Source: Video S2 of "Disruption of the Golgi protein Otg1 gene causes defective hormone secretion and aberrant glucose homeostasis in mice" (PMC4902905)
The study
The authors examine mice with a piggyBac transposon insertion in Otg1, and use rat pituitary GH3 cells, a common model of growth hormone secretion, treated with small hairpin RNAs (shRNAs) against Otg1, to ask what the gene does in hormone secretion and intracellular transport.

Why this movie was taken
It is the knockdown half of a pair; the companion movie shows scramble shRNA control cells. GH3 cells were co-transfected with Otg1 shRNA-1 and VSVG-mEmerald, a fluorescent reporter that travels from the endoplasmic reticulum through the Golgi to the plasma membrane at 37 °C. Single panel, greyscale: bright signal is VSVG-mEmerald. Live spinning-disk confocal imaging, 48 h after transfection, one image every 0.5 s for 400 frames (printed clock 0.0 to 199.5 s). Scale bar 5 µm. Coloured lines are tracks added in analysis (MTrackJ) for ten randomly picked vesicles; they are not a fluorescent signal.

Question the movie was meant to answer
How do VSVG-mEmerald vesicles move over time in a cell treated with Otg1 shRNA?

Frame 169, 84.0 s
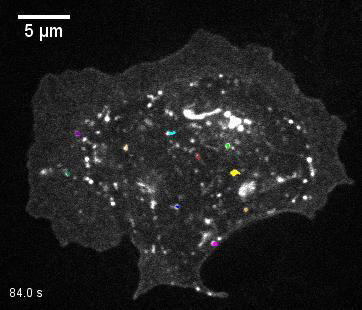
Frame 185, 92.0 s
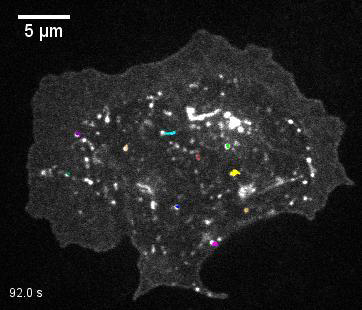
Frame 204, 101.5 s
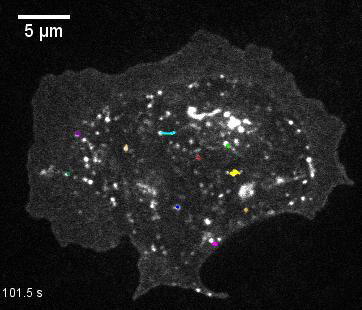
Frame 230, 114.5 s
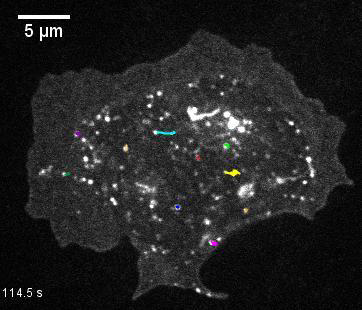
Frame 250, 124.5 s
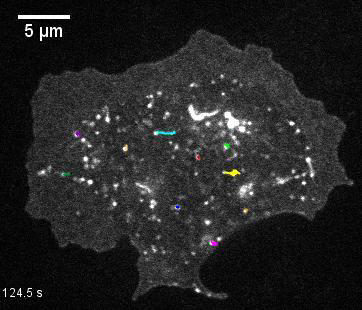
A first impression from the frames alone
One site on the Golgi-like bar is pulled again and again, with no visible carrier leaving for most of the movie. Seen: from about 73 s the inner end hooks. Spurs form and are lost at the bend near 95 s and 106-113 s. A small loop opens and closes around 131-144 s, the arm folds into a wedge by 166.5 s, and it regrows by about 180 s. Established: motors pull tubes from Golgi and endosomal membrane, and such tubes normally end in fission. Inference: force generation at this site survives while fission or release is scarce. That would place a block at scission rather than pulling, which the slow-vesicle reading does not separate. The bar may instead be a large endosomal or post-Golgi tubule, since it bends like one flexible tube.

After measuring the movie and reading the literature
A bright membrane bar grows spurs that vanish
In one rat pituitary cell treated to lower Otg1, the bent end of a large bright membrane bar grew two clear spurs (and one broad bulge) toward the same side that vanished within one to two seconds, but the movie cannot tell whether they sprang back or shed dim membrane, so a block in membrane cutting is not shown.

What could not be shown comes first. The claim of blocked cutting needs a spur-to-release ratio in control and knockdown cells, and a test able to see a small carrier leave. The first cannot be run with one cell per condition. The second was run and lacked power: a synthetic spot as bright as an ordinary vesicle scored below the no-event 90th percentile, and an earlier positive control based on a fading bead failed, because most of that signal fall came from the other end of the bar.

What is seen is narrower. In this one cell, two clean spurs grow leftward from the bend of one bright bar, at about 0.05 and 0.12 um/s, and vanish within one to two seconds near 102 and 113 s; a broad bulge is lost near 173 s. The result holds at four thresholds and with a shifted origin. Drift is small and no frames are repeated. The bar is clipped, so its inner brightness is unreadable.

Slow growth with fast loss suits a tube that is pulled and then let go, but release would look the same. Bar signal is unchanged across the second spur. After the first it dips and recovers, yet distant structures dip as well. After the broad bulge it falls and has not recovered five seconds later. Retraction is therefore favoured for one event, compatible with the second, and undecided for the third. No bright slow carrier is seen; dim, fast or out-of-plane carriers remain possible.

Events just before the reader's window count against a cutting block. At the same end a bead comes out, rejoins, comes out again and is best separated at 61-67 s before fading in place, although a thin link cannot be excluded. The bar's other end parts from its neighbour. The end knob itself had joined the bar in the first 40 s. One body in the control cell also throws a spur.

The paper measures vesicle speed and directionality only; its Fig. 5e,f shows the bent bar as an uncommented still. In published HeLa cells, carriers leave the Golgi at hotspots at its extremities, and loss of fission gives long attached tubules. The short spurs here do not match that loss.

Best reading: ordinary pulling and retraction of a Golgi or endosomal tube, about 60%. The cause, the organelle and any role of Otg1 are untested. All that is left as new is the occurrence of such spurs in one Otg1-knockdown cell. Volumetric, unclipped movies of many control, knockdown and rescued cells would decide.

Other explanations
1. Dim, fast or out-of-plane carriers leave when the spurs vanish, about 25%. FOR: fast loss looks the same; the path search could not have found ordinary vesicles; bulge 3 is followed by a lasting fall. AGAINST: no bright slow carrier after spur 1, and no signal loss at spur 2.
2. Otg1 loss blocks scission while pulling survives (the reader), about 6%. FOR: 2 clean spurs without a visible carrier; slow vesicles in the paper. AGAINST: a bead separates at this same end before the window (1 site, though a thin link is not excluded); the right end parts from its neighbour; no long Golgi-connected tubes such as follow fission loss elsewhere; no control ratio.
3. Bending, rotation or focus tilt of one flexible tube, about 9%. FOR: the whole end swings and loops; signal of several structures dips together at about frames 201-214. AGAINST: three-armed shapes at frames 193-202 and 216-225, small drift.
Organelle identity is open under all of these.

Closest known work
PMC5665954 (opened, passages), nearest: GFP-RAB6 carriers leave the HeLa Golgi at a few hotspots at its extremities (6.4 per Golgi, 12.5 vesicles/min); KIF20A or Myosin II inhibition gives long Golgi-connected tubules, fewer vesicles and impaired VSV-G traffic. Same: activity at the end of a Golgi-like structure, VSVG cargo, question of fission. Differs: release quantified, long tubules; here spurs under 1 um in one Otg1-knockdown GH3 cell.
PMC4021352 (opened, passages): motors set motility and shape of ER-to-Golgi carriers; dynein depletion causes tubulation. Differs: ER-to-Golgi step.
PMC10419233 (opened, passages): confirms Otg1 is CCDC186, acting in dense-core vesicle maturation and cargo sorting; no tube dynamics in the passages read.
PMC4530959 (not opened, abstract opening): PKA needed for fission and fusion of Golgi-to-ER tubules.
PMC4871572 (not opened, abstract opening): EARP, EIPR-1 and the RAB-2 pathway in dense-core vesicle cargo sorting.
Left as new: only that such spurs occur on a VSVG bar in one Otg1-knockdown cell.

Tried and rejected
My first whole-box mass check and its bead positive control are withdrawn: splitting the box shows that most of that fall came from the right end. The synthetic-carrier search lacked power for ordinary vesicles. Skeleton ends at threshold 200 were unstable. Area at thresholds 90, 130 and 200 gave small mixed changes. Solidity did not separate the two cells, and the control body's shrinkage is unusable because coloured tracks cover it. A spur-to-release ratio could not be run with one cell per condition. Seven literature searches showed no title or abstract opening on Otg1/CCDC186 and tube scission.

